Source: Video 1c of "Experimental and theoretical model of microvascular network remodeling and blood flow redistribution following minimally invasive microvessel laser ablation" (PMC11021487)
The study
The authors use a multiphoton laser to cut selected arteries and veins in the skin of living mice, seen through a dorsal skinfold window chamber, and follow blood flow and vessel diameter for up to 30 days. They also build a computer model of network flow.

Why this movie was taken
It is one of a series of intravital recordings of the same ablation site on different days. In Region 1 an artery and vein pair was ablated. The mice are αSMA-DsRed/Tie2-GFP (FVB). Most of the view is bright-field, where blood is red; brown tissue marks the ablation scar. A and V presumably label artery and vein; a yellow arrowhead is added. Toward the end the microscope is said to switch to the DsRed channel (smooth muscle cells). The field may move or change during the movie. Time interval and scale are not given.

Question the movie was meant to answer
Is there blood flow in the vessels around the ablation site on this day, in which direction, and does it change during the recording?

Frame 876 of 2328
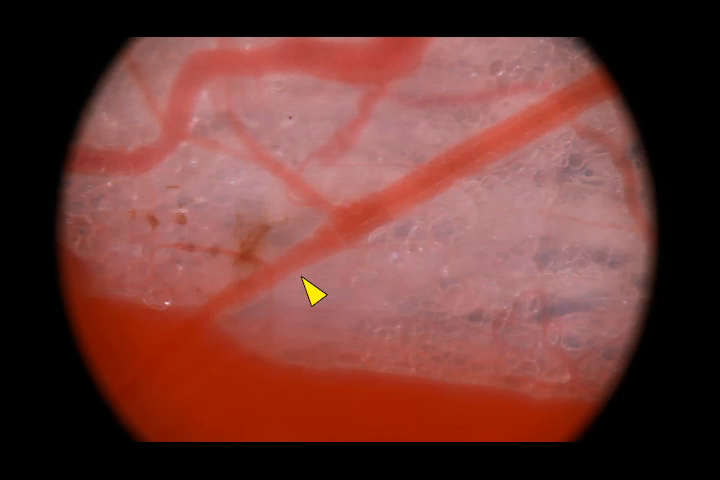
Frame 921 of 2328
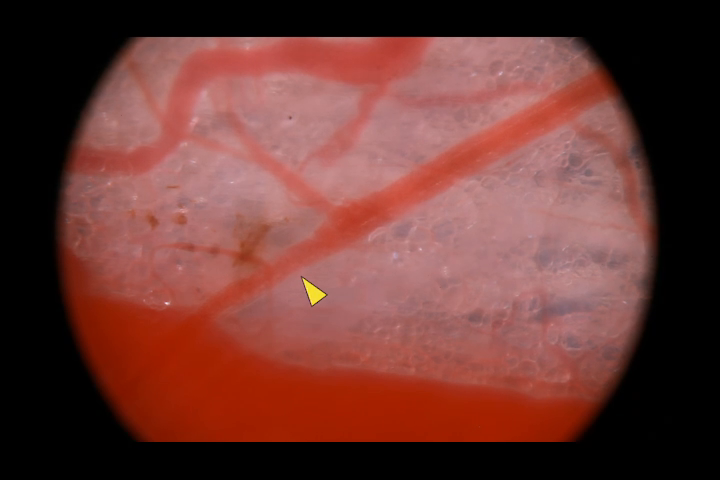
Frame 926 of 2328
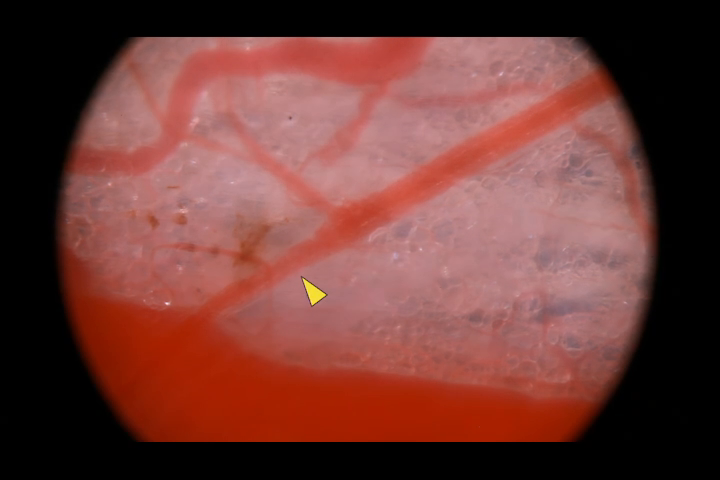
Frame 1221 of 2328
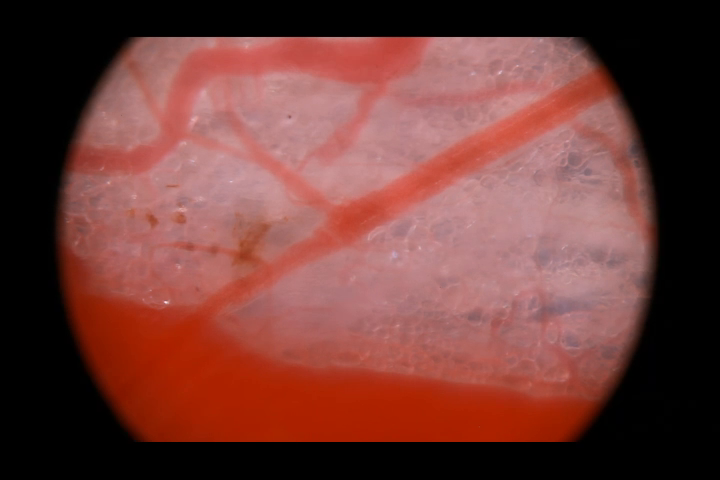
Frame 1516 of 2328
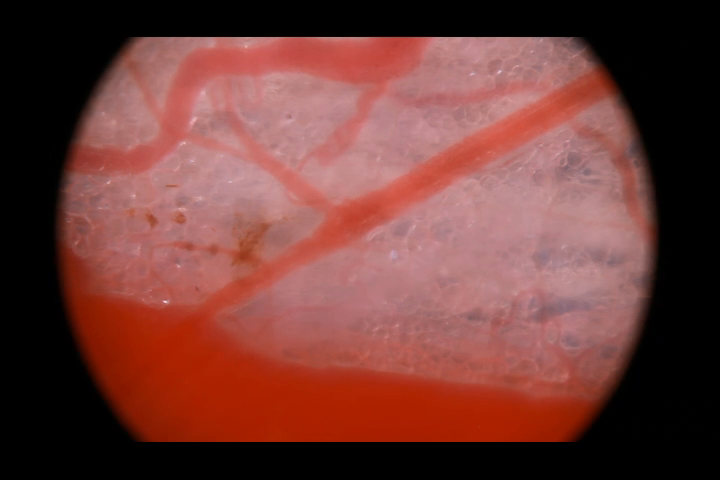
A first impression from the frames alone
Two opposed arterial streams share one outlet and trade places while calibres hold. Seen in the frames and followed in the notes: neck blood runs from the scar toward the side branch, while distal-segment blood runs backward from the fork to the same branch. When the neck nearly stalls (about 1141 to 1173), the collateral stream is fastest. When the neck surges, the collateral slows, and it is almost at rest by 1861. The vessels show no visible change of calibre. Inference: reconnection does not by itself restore antegrade perfusion. The healed segment must win against an established collateral, and the winner can switch within one recording. The source of the pressure change lies outside the view.

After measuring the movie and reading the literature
Healed artery and detour flow trade off
In one recording of one mouse, blood arriving through a regrown piece of artery met blood flowing backwards from detour vessels, and over about a thousand movie frames one stream gained speed while the other lost it.

What cannot be tested comes first: the movie is available only at every fourth frame, no pressure was recorded, and the exchange of flow could be measured in one recording of one junction in one mouse. Four other movies could not test it.

When a cut artery regrows, the tissue beyond it has been living on detour vessels. Here the two supplies meet. In the second clip, blood in the healed neck runs from scar to junction, blood in the wide segment beyond runs backward to the same junction, and the side branch carries blood out. Speeds are reciprocal: Spearman -0.87 over 48 windows, -0.93 in 35 windows without field movement. This is a slow exchange. The earliest third gives only -0.40 (p=0.22), and first differences are not significantly linked.

Two parts of the first report do not hold fully. The backward stream is slow, not stopped, at the last measurable point. And calibres do not all hold: the wide segment does, but the side branch widens about 8%, in step with the neck's gain (rho 0.77). That may be a true change of tone or optical drift.

After the stage moves, the wide artery drifts about zero and then turns forward (+0.97 and +0.60 at 2221-2301) while flanking tissue stays still. Blood from the fork still runs back into the next side branch. So the meeting point has shifted to the next branch, if the two views show one continuous artery, which I infer.

The simplest explanation is two inlets competing for one outlet, where reciprocal speeds follow from mass balance. The driver is untested. Faster branch flow with a strong collateral suggests the collateral giving way, but that test fails within halves of the data, the widening branch confounds it, and clip 1 does not fit. Volume balance also does not close well.

The authors' captions already describe sluggish, oscillatory flow opposed by collaterals, and reversal within minutes. None of the figures I opened plots it within a session. The movie shows the fast backward distal state before the sluggish one, unlike the caption's order, but the first clip's neck is unresolved. The nearest other paper opened is a model of oscillation in redundant networks. What is new is modest: paired speeds and a moving meeting point, once.

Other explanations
1. Drift artefact (axes nearly parallel, so drift would mimic the effect). Against: correlation rises to -0.93 without moving windows; flanking tissue near zero. About 2%.

2. Aliased direction. Against: continuous streaks; lag-2 shift about twice lag-1 in the wide segment. About 2%; single neck speeds above 9 uncertain.

3. Collateral pressure falling. For: branch speed is higher when the collateral is strong, rho +0.69, and lower when the neck surges, rho -0.71 (12 windows). Against: within early and late halves -0.71 (p=0.12) and -0.32 (p=0.54); the widening branch would itself lower speed; clip 1 has a fast collateral (-16) with a slow branch (12-13). About 40%.

4. Feeder pressure rising. Against: branch speed falls with neck surge, though widening blurs this. About 25%.

5. Change in tone, including the widening branch (rho 0.77) or vessels outside view. Newly supported by a check, but an 8% half-maximum change could also be focus or tint drift. About 25%.

6. Self-sustained oscillation from blood rheology (PMC9270315). No periodicity tested. About 5%.

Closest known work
PMC11021487, the source paper, opened: reports the same event in words. Left as new: paired speeds, the calibre check, and the meeting point at the next branch later in the session.

PMC9270315, passages opened: model of three-node networks with a redundant vessel, predicting self-sustained oscillation; it cites oscillations in vivo and in vitro. Same idea of a redundant link; differs in being theory without a regrown vessel, and no periodic oscillation is shown here.

PMC7374915, abstract opening only: collateral donor flow falls after a blocked coronary is opened. Same competition at organ scale.

PMC7067739, abstract opening only (the attempt to open was refused): pial collateral flow during stroke.

Searches covered open titles and abstracts only.

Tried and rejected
Fixed calibre for all three vessels: rejected for the branch.

Collateral pressure as main driver: lowered, since the branch test fails within halves and calibre is a confounder.

Clip 1 neck direction: no consistent peak, although distal, branch and vein were found by the same approach.

Sliding-window branch speeds: unreliable, replaced by lane-averaged correlation.

Clip 3 tissue line used first gave -1 to -1.75 at 2201-2265 at modest score; replaced by four flanking strips, all near zero.

Day 20 near the fork: unresolved. Day 30: unresolved. Region 2: unresolved.

